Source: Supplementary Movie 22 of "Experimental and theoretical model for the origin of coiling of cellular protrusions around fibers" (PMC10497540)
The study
The authors combine a physical model of a spreading membrane with 3D live imaging to ask how the leading edge of a cell protrusion moves on fibers of different size and cross-section: round polystyrene fibers (200, 1500 or 3000 nm diameter) and flattened ribbons (about 600 by 50 nm).

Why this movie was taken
It is one of a group (Movies 19-23) showing C2C12 mouse myoblasts on fibronectin-coated suspended fibers, used to track membrane ruffles. Which fiber type this one shows is not stated. Grey is GFP-labelled actin (LifeAct-GFP), imaged by dual-view light-sheet microscopy and apparently shown as a projection looking along the fiber, with the fiber normal to the image. Single panel. Colored dots and lines are hand-drawn tracks of ruffles added by the authors, not fluorescence. The clock runs from 00:00 to 02:58, read as min:s, which fits 120 frames at 1.5 s. Scale bar 1.5 µm.

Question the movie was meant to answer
How do the actin-rich ruffles at the cell edge move relative to the fiber axis over time?

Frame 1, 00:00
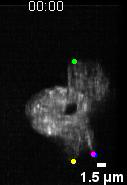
This is a C2C12 myoblast wrapped around a suspended, fibronectin-coated fiber and viewed end-on, with LifeAct-GFP reporting filamentous actin. The unlabelled hole, roughly 2 µm across and enclosed by actin, is probably the fiber itself, which would suit one of the thicker round fibers better than a 200 nm fiber. The cell sits eccentrically on it, with most of its mass to one side and only a thin layer covering the other; the bright puncta near the outer surface are probably dense cortical actin.

In spreading cells generally, Arp2/3-branched actin polymerizes against the membrane and pushes out thin sheets, while integrins bind fibronectin and anchor them. Sheets that fail to adhere lift off as ruffles and can fold back or sweep sideways. On a fiber, a curved adhesive surface, such motion can become rotation about the axis, or coiling, and the tracks test for this.

At the start, the cell already carries free ruffles on roughly opposite sides of the fiber. One broad, faint sheet stands about 5 µm off the body, dim as expected for a thin lamella. Opposite it are a dim, ragged sheet and a slender actin-rich ridge, perhaps a fold seen edge-on or a filopodium-like rib. The authors have marked the tips of these protrusions; a single frame cannot yet show their direction.

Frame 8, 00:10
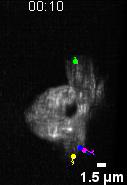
The lower protrusions are pulling in and folding together rather than growing. For about six seconds the actin-rich ridge barely moves, then within roughly four seconds its tracked tips shift 1.5 to 2.5 µm inward and toward the neighbouring ragged sheet. The gap between ridge and sheet closes, leaving a single edge. Typical lamellipodial actin assembly takes tens of seconds to cover that distance, so this is more likely an unattached fold swinging as a whole, driven perhaps by cortical tension or myosin pulling at its base. The ragged sheet first extends slightly, then shortens by about 1 µm.

Around the fiber, the ridge tips turn only about 10 to 15 degrees, toward the bulky side of the cell, so coiling cannot yet be separated from retraction. The opposite sheet's tracked tip stays nearly in place while its far flank narrows and separates into a small flap, so the ruffles are not turning as one. A new LifeAct focus below the fiber may be actin in a fold or simply overlapping layers in projection.

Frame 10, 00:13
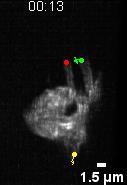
The broad ruffle on the far side of the fiber from the ridge is parting into two narrow, actin-containing blades. Its LifeAct signal thins along the middle first, then a dark cleft opens nearly to the base, within about three seconds. The new track marks the blade nearer the cell bulk, whose tip stays almost still, while the neighbouring mark shifts about 1 µm away, mostly in the last 1.5 seconds. Retrograde flow or disassembly would probably not clear several micrometres so fast. More likely, free folds are narrowing or curling, so the earlier "sheet" may have been two ruffles overlapping in projection.

The mark's shift is roughly 7 degrees about the fiber, in the same rotational sense as the earlier ridge. The outer blade's far margin, however, draws in by nearly 10 degrees in the opposite sense. The blade is therefore shrinking from both flanks rather than swinging as a whole, and the mark may simply have settled on its tip as the sheet split. With its partner stationary, this is not coordinated coiling so far.

Opposite, the ridge is absorbed into the cell flank and its tracks end, while the remaining sheet shortens slightly. The LifeAct focus beside the fiber persists and broadens into a band, perhaps bundled actin or an infolding sheet.

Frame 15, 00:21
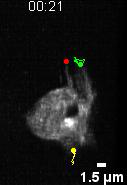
The ruffles are flexing and refolding rather than circling the fiber. The outer blade's tracked tip moves slightly further from its partner until about 00:15, then turns back and drops inward by nearly 1 µm. The blade itself swings back toward its partner: its far margin travels roughly 20 degrees around the fiber, opposite to the ridge's earlier sense, as the separate flap merges with it. Faint LifeAct fills part of the cleft, so the blade probably also opens more face-on. Its partner narrows to a thin line with an almost fixed tip, as a sheet rotating edge-on or losing actin would. The sheet as a whole thus draws together, which does not look like the start of coiling.

On the opposite side, the tracked ragged sheet retracts another 0.6 µm, steadily, while a small faint flap emerges beside it.

The LifeAct band next to the fiber condenses into a brighter focus under 2 µm across. This persistent concentration may be an adhesion-linked actin bundle running along the fiber, seen end-on. Local actin assembly, contraction or a collapsing fold could also produce it.

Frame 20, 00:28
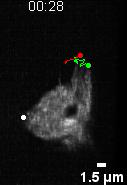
The two blades beyond the fiber now swing together in the same rotational sense, the first coordinated turning seen here. After pausing until about 00:22, the inner blade's tracked tip travels about 2.5 µm in six seconds, roughly 15 degrees around the fiber. The outer blade follows by about 10 degrees, also in the ridge's earlier sense. The earlier reading of unrelated flexing was therefore too strong, though this arc is still far from a full coil.

The inner blade tilts over its base, while a neighbouring filopodium-like spike hardly moves, so the ruffles pivot rather than the whole cell rotating. Such speed favours bending of a free sheet, perhaps biased by uneven actin assembly at its base. Its 1 µm gain in reach could reflect growth or unfolding.

Opposite, the ragged sheet's track ends at the cell margin, leaving a frayed fringe. The bulky end tapers into a newly tracked, nearly stationary faint tip. The LifeAct focus dims and spreads, making a stable bundle less likely than transient actin or a fold loosening.

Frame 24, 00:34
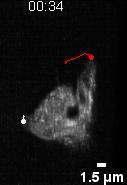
The two blades beyond the fiber close into one ruffle that keeps leaning in the same rotational sense. The inner blade's tracked tip travels about 1.8 µm, another 10 degrees around the fiber, bringing its total to about 25 degrees. The outer blade moves less, so the inner one catches up; their ends meet by about 00:33, when the outer track stops, leaving an actin-poor oval between them. They are probably two edges of a folded or cupped sheet, although overlap in projection could look similar.

A cleft now separates this ruffle from the cell bulk and deepens toward the fiber, which fits bending about a narrow base. LifeAct brightens along the outer edge, from either new actin or a fold seen more edge-on.

The faint tip at the bulky end drifts about 0.6 µm in the opposite rotational sense while the actin-rich margin behind it draws in slightly, so the cell as a whole is not spinning. The spike fades, and the LifeAct focus beside the fiber persists, so calling it transient was premature.

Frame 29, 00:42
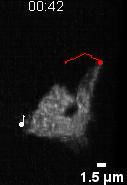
The combined ruffle keeps pivoting about the fiber at almost constant reach. Its tracked tip covers about 1.7 µm, another 10 degrees in the same sense, for a total near 35 degrees, while staying about 9 to 10 µm from the fiber. The advance is uneven: a quick step, a brief slip back, then slow gain. Turning without lengthening favours bending or swinging at the base over tip growth. The actin-poor oval between the blades fills by about 00:36, leaving a tapering sheet with a LifeAct-rich outer edge, which supports one folded or cupped ruffle.

The opposite-end tip drifts another 0.6 µm in the contrary sense, so the cell still is not spinning. The bulk becomes triangular, its far margin peaking at the spike's base; the spike had in fact reappeared until about 00:39. Cortical tension is probably redistributing actin-rich cytoplasm.

The LifeAct focus beside the fiber disperses, favouring transient actin or a fold. The hole keeps a diameter of about 2 µm and the oblique outline it has shown in many earlier frames, so it probably marks the fiber, blurred by the imaging, with no sign that a membrane gap is opening beside it.

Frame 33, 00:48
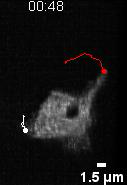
The combined ruffle keeps leaning around the fiber in the same sense, but now shortens as it turns. Its tracked tip moves about 1.6 µm, half of that in one quick step near 00:45-00:46, adding roughly 8 degrees for a total near 45 and losing about 0.8 µm of reach. The base stays nearly upright while the outer half tilts away, so the sheet bends along its length rather than swinging rigidly. It also narrows, probably through partial folding or edge-on rotation, though retraction could contribute.

The cell bulk loses its peak by about 1 µm and becomes flat-topped, while actin-rich cytoplasm fills the bottom of the cleft. The fiber hole keeps its size, so this cytoplasm moves around the fiber without closing any visible gap against it. The bulky-end tip shifts about 1.2 µm, partly inward but again in the contrary sense.

Opposite the ruffle, the frayed fringe widens into a faint, thin sheet, probably new lamellar protrusion or an unfolding flap.

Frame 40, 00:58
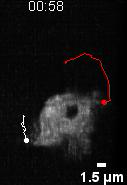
The combined ruffle completes most of its swing, then collapses toward the cell. From about 00:51 to 00:55 its tracked tip accelerates, covering 1.8 µm in the fastest 1.5 seconds. The sheet now tilts from near its base, not just in its outer half. It turns about 35 degrees in the same sense, for a total near 80, while reach falls from about 8.6 to 5.4 µm. Turning then stalls and the tip pulls inward by 1 µm, leaving a dim stub. Such speed favours an unattached sheet folding or recoiling under membrane and cortical tension, though actin disassembly probably contributes to the fading. This is partial coiling without a completed turn.

The bulky end meanwhile bends about 10 degrees in the contrary sense, its faint tip moving 1.7 µm, and its margin arches into a tapered foot. Because they turn in opposite senses, the two arms are folding toward the same side of the fiber, not being carried by a rotation of the whole cell. There the streaky fringe lengthens modestly, either protruding or unfolding.

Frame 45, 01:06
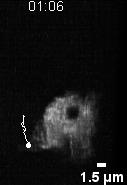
The swung ruffle is now being lost into the cell flank. Its tracking ends after 00:58, and the dim stub fades by about 01:04, as expected of a collapsed fold settling back or losing its actin. It did not carry on round the fiber, so its coiling stopped at a partial turn.

At the bulky end, the actin-dense foot draws back about 1 µm, while the tracked faint tip moves 0.9 µm at nearly constant reach, another 6 degrees in the contrary sense. The widening space between them holds weak LifeAct signal, so a thin sheet probably remains as thicker, actin-rich cytoplasm withdraws, perhaps under cortical contraction. Slow pivoting without lengthening again suggests bending rather than tip growth.

A LifeAct focus in the bulk's outer flank sharpens at 01:00-01:01, then disperses by 01:04, suggesting brief actin assembly or a passing fold. The opposite fringe keeps its length, but a thin actin-containing edge appears beside the cleft by 01:06, probably a fold seen edge-on. The actin texture close around the fiber shows no steady turning, so the tip is moving relative to a cell body that is not itself rotating.

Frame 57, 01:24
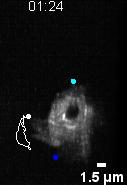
The sheet at the bulky end opens along the cell flank and starts back around the fiber, now in the same rotational sense as the collapsed ruffle. Its mark pauses until about 01:12, jumps roughly 2.5 µm in three seconds, then travels more slowly, turning back about 35 degrees to nearly its starting position while its reach rises to about 10 µm and falls to 7. Until about 01:21, though, the mark lies up to almost 3 µm beyond clear LifeAct. The visible sheet mainly broadens, and its centre turns only about 5 to 15 degrees. A free sheet rocking on its base, thin or actin-poor at its rim, fits this; the earlier contrary drift was not sustained coiling.

Behind it, the dense foot loses its taper and the neighbouring cleft fills with weak LifeAct signal. Where the earlier ruffle collapsed, a thin projection springs out to about 7 µm from the fiber within three seconds (01:07-01:10), stays near one angle, and is gone by 01:16. Such speed favours unfolding over new polymerization, so some of that fold had probably persisted.

A straight transverse LifeAct streak crosses the bulk at one fixed level, so it may be a reconstruction seam rather than actin. A focus and an arc then sharpen beside the hole, perhaps adhesion-linked actin or membrane folds along the fiber. Faint new ruffles are now tracked on opposite sides; their direction is not yet clear.

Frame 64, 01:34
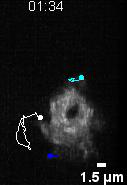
The sheet at the bulky end ends its return swing by folding up against the cell flank. Between 01:25 and 01:27 it narrows to a thin LifeAct line, as a sheet turning edge-on would, then tilts further on its base and shortens into a curved stub beside a narrow cleft. Its tip comes in about 2 µm, to roughly 5 µm from the fiber, with little net angular change, so pivoting has given way to collapse. This resembles the first ruffle's end and again suggests weak or absent attachment, with recoil and probably actin loss.

The two newly tracked ruffles, on opposite sides of the fiber, both shift in the prevailing sense. The bulk-side tip creeps about 6 degrees. The other drifts back slightly, then jumps about 1.7 µm in one 1.5 s step; a faint flap already lay there, so the mark may have switched folds. This hints at a shared rotational bias, not established coiling.

The bright LifeAct focus beside the hole lasts until about 01:33, then dims, while the arc broadens. The streaky fringe breaks up and fades.

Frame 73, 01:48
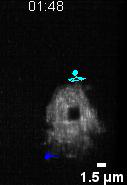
The fold at the bulky end reopens, so its earlier collapse was not final. By 01:36 a flap stands off the cell flank; it then swings back in the contrary sense, thins to a faint spike and is largely gone by 01:48. Its track turns about 35 degrees the same way at roughly 5 to 6 µm reach, then ends after 01:46. By 01:42, though, the mark sits at the cell margin, beside the spike rather than on its tip. A second reversal fits a loosely anchored sheet rocking on its base rather than progressive coiling.

The ruffle on the thin side undoes most of its jump, returning about 10 degrees and gaining nearly 1 µm of reach, mostly late. Only the bulk-side ruffle creeps on, by about 3 degrees, which weakens the shared bias I suggested.

The cell body broadens into a cone, probably as cortical tension redistributes cytoplasm. The hole becomes rounder without shrinking, so no gap beside the fiber visibly closes. The LifeAct focus disperses by 01:43, arguing against a stable bundle; the thin line near it may be a fold edge or a reconstruction seam.

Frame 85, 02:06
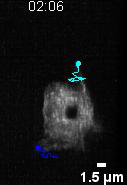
The cell redistributes its actin-rich body around the fiber while its two tracked ruffles behave differently. The bulk-side ruffle keeps circling, about 12 degrees further in the prevailing sense at a nearly constant reach of 8 µm. It pauses around 01:57-02:00, slips inward, then advances roughly 1 µm by 02:06. A faint LifeAct-containing sheet now joins its mark to the cell, making a real lamella more likely. The thin-side ruffle instead moves mainly radially: its tip goes out about 1.6 µm by 01:54, partly back, then out again, turning only 5 degrees. This modestly revives the shared bias, still far from a full coil.

Meanwhile a flank sheet lengthens about 1.5 µm toward the bulk, in the contrary sense, and by 02:06 merges with it, filling the notch. The cone becomes a blocky body, so the ruffle is not simply carried by whole-cell rotation. Cortical tension and unfolding membrane probably drive this reshaping. A small LifeAct focus recurs at the hole's margin, possibly a fiber-contact site or a fold.

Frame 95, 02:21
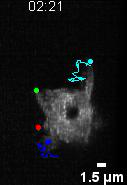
The two tracked ruffles part ways again: the thin-side one builds and turns while the bulk-side one collapses. From about 02:10, the thin-side tip moves roughly 12 degrees in the prevailing sense, with a brief slip back, and its reach rises from about 8 to 9 µm. A LifeAct-rich blade below it lengthens by about 2.5 µm toward the mark, so this track now follows a clear structure. That pace is quick for polymerization alone, so unfolding or edge-on rotation probably contributes; two bright margins at 02:18 suggest a folded sheet.

The bulk-side tip holds until about 02:13, then retracts roughly 2 µm and slips back a few degrees. Its long advance was thus not sustained coiling, which weakens the shared bias.

Meanwhile the bulk's rounded corner draws out into a newly marked point, displaced in the contrary sense as the flank behind it becomes concave, probably from local protrusion plus cortical tension. Another new flank mark has little visible LifeAct beneath it. The focus beside the hole peaks near 02:10 and vanishes by 02:13, so it was transient.

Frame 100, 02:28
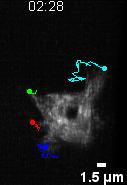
The thin-side sheet now turns about the fiber without growing longer, the clearest pivoting since the first ruffle collapsed. Its tip holds its LifeAct-labelled reach near 9 µm while turning about 16 degrees in the prevailing sense. It slips back around 02:25, then covers roughly 1.8 µm in the last three seconds. As it leans, the narrow blade broadens into a fainter, streaky sheet, so it is probably opening from edge-on toward face-on. Constant reach at this speed favours bending about the base over tip polymerization.

The bulk's pointed corner instead extends about 0.9 µm, mainly after 02:24, and drifts 5 degrees in the contrary sense, continuing the turn the body's shoulder has been making for some 25 seconds; its flank straightens, as expected of a membrane edge under tension. The neighbouring flank mark moves 11 degrees the opposite way, though still over very weak LifeAct signal. These divergent motions about one axis again argue for independent ruffles, not whole-cell rotation.

LifeAct brightens in a streak beside the hole near 02:24, then in a focus on the bulk side, probably transient actin assembly or folds.

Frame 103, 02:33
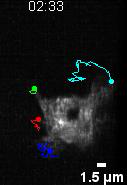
The thin-side sheet keeps swinging about the fiber but is now starting to collapse. Its tracked tip creeps about 5 degrees in the prevailing sense until 02:31, then covers roughly 1.8 µm in 1.5 seconds. It turns about 15 degrees in all and loses nearly 1 µm of reach, falling to about 8 µm. The sheet spreads into two faint LifeAct strands as it shortens, so it is probably folding over while thinning or losing actin. The first ruffle also combined rapid turning with shortening, which again favours recoil of a weakly anchored sheet over growth-driven coiling.

The bulk's corner undoes its extension: its LifeAct-labelled edge withdraws after 02:30, and its mark returns about 6 degrees in the prevailing sense. The neighbouring flank mark moves mainly inward, while the older bulk-side track slips about 8 degrees the contrary way, so rotation still is not shared.

The LifeAct focus beside the hole intensifies, becoming a short band before compacting, which suggests local actin assembly or contraction, though a fold could look similar.

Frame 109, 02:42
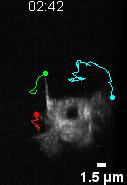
Three of the four tracked ruffles now turn about the fiber together, the strongest sign yet of a shared rotational bias. The bulk's corner draws out into a slender LifeAct-rich spike standing about 3.5 µm off the body, and its tip swings roughly 23 degrees in the prevailing sense while its distance from the fiber rises by only about 0.4 µm. The base brightens as the projection narrows, so it is probably a sheet turning edge-on, although a bundled, filopodium-like rib is possible. Pivoting explains this 3 µm sweep better than tip polymerization.

The thin-side sheet pauses until about 02:36, then turns another 18 degrees but loses over 1 µm of reach and fades into a ragged flap, continuing its collapse. The neighbouring flank mark nets about 8 degrees the same way, with a slip back and still little LifeAct beneath it.

The actin texture close around the fiber shows no matching turn, which favours pivoting at the bases over whole-cell rotation. The older bulk-side ruffle barely moves before its track ends, leaving a faint fan-like sheet. The focus beside the hole spreads along its margin, then dims, consistent with transient actin or a fold.

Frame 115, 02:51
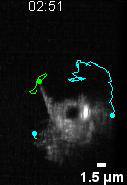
The shared turning breaks down: the slender projection from the bulk's corner swings back while the thin-side sheet keeps going. The corner tip reverses about 12 degrees, undoing half its last sweep, and loses only about 0.3 µm of reach, again a pivot. Its LifeAct dims and broadens at the base as it leans, favouring a sheet turning from edge-on over a bundled filopodium. The bias I called strongest at 02:42 was therefore short-lived.

The thin-side ruffle advances another 25 degrees, with nearly 2 µm in a single step near 02:48. Its net sweep is about 100 degrees, the largest here but far from a full coil. A broad, faint LifeAct sheet lies beneath the mark and turns with it while its trailing edge clears, so one thin sheet is probably being followed. It now nears the edge of the imaged volume, so its true reach may be greater.

Between fiber and sheet, a new LifeAct focus forms on the opposite side of the fiber from the previous one. It dips near 02:46, then becomes as bright as the focus seen before 00:30. Local actin assembly at a fiber contact is possible, as is compaction of the folding sheet's base. The lower fan narrows into a ragged, longer tongue, probably refolding; a new flank mark nearby barely moves.

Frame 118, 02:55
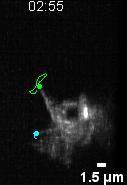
The thin-side sheet adds a last small turn before its track ends, while the corner projection continues to fall back. Up to 02:54, the thin-side tip moves about 8 degrees further in the prevailing sense at nearly constant reach, for a net sweep near 105 degrees. A faint LifeAct fan still spans the distance out to where the mark was at 02:55, thin and spread out, and its outer rim may lie beyond the imaged volume.

The corner tip turns about 5 degrees the contrary way and comes in 0.6 µm, mostly in the last step, adding retraction or folding to its pivot. The lower tongue's ragged tip also shifts in the contrary sense, while the flank mark barely moves. Independent ruffles still explain this better than whole-cell rotation.

The LifeAct focus stays intense but narrows, and a short blade above it brightens. They may share an actin-rich fold at the sheet's base, though a fiber-contact site remains possible.

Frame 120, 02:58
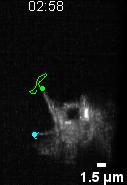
The corner projection stops pivoting and simply shortens. Its tip comes in about 0.6 µm over three seconds with almost no further angular change, and its base opens into two roughly parallel LifeAct strands, so it is probably a folded sheet settling back under membrane and cortical tension. Actin loss at the tip could contribute.

The flank mark dips inward, then moves out about 0.6 µm, and by 02:58 a thin LifeAct thread joins it to the cell. This makes a real protrusion likelier there, either a sheet edge or a filopodium-like rib. The lower tongue fades and recedes, while the untracked thin-side fan reaches weakly further in the prevailing sense.

The bright focus remains beside the nearly fixed hole, and a smaller one sharpens on the hole's margin; fiber contacts or folds remain possible.

Over three minutes, the ruffles pivot, reverse and collapse largely independently. The prevailing sense recurs, but none completes a turn around the fiber.

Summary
A C2C12 myoblast encircles a suspended fiber and extends thin, LifeAct-labelled sheets that pivot about their bases, fold and collapse. In spreading cells generally, branched actin pushes such sheets out, and those that fail to adhere become ruffles. Here the sheets often turned at nearly constant reach, sometimes over 1 µm in 1.5 s, so bending or recoil of loosely anchored sheets probably dominated over tip growth.

One early ridge folded into the flank by 00:13. Two blades beyond the fiber joined by 00:33, leaned around it, swung fastest at 00:51-00:55 and collapsed, with a brief re-extension to about 7 µm at 01:09-01:15. The bulky-end sheet drifted the contrary way, rocked back at 01:12-01:24, folded, reopened by 01:36 and reversed again. From about 02:10 a thin-side sheet lengthened, turned and faded. A corner projection swept with it until 02:42, then fell back and shortened by 02:58. Neighbouring ruffles and margins often turned in opposite senses, and the actin texture close around the fiber showed no steady turn, so the cell as a whole was not rotating.

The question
The ruffles move about the fiber axis in partial, uneven arcs, with pauses, reversals and radial retraction; none completes a turn. The joined ruffle turned about 80 degrees (00:22-00:58), and the thin-side track netted about 105 degrees (01:24-02:54), both in the same sense. Most of the second arc came after 02:10, when visible LifeAct moved with the mark; before that the mark lay on a very faint rim and may have switched folds. Both fast swings averaged about 2 degrees per second. Other ruffles went back and forth (00:22-01:24 at the bulky end, where the mark ran ahead of the visible sheet; 02:33-02:55 at the corner) or simply shortened (02:55-02:58).

The movie answers partly: rotation about the fiber is clear, but sustained coiling is not shown. One cell, an unstated fiber type, projected views and an imaged volume that ends about 8 µm from the fiber on the side both large swings reached limit the conclusion.

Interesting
1. The two largest swings share one rotational sense, but substantial contrary turns occurred too: about 35 degrees at the bulky end (00:22-01:10) and a similar turn of the body's shoulder (02:01-02:28). A bias could reflect chiral actin, cell asymmetry or chance. Filopodia of other cells sweep with a preferred handedness, at average speeds of only about 0.1-0.4 degrees per second, and slow when myosin V or X is silenced [PMC8960877]. The sheets here swing several times faster and about a fiber, so that mechanism need not apply. Confidence in a bias is low. Score turning sense in many cells with a known viewing direction, then perturb formins, myosin V/X or myosin II.

2. LifeAct foci appear and disperse at several different sites around the fiber hole. The two brightest, at about 00:13-00:27 and 02:48-02:58, lie on different sides and both come close to saturating the display, so neither can be called brighter. The late one forms as the thin-side sheet folds down. Each could be actin assembly at a fiber contact or a compacted fold. I am confident that separate foci recur, but unsure of their identity. Image LifeAct with paxillin and a membrane marker in full 3D, and compare fibers with less fibronectin.

3. The actin-rich body shifts from mostly one side of the fiber (00:00) to a more even ring (01:24) and then a ragged, redistributed mass (02:58). Cortical tension may be moving cytoplasm, though cell movement along the fiber through the imaged slab could look the same. Confidence is moderate for the change, low for its cause. Track a cytoplasmic volume marker along the fiber, with and without blebbistatin.

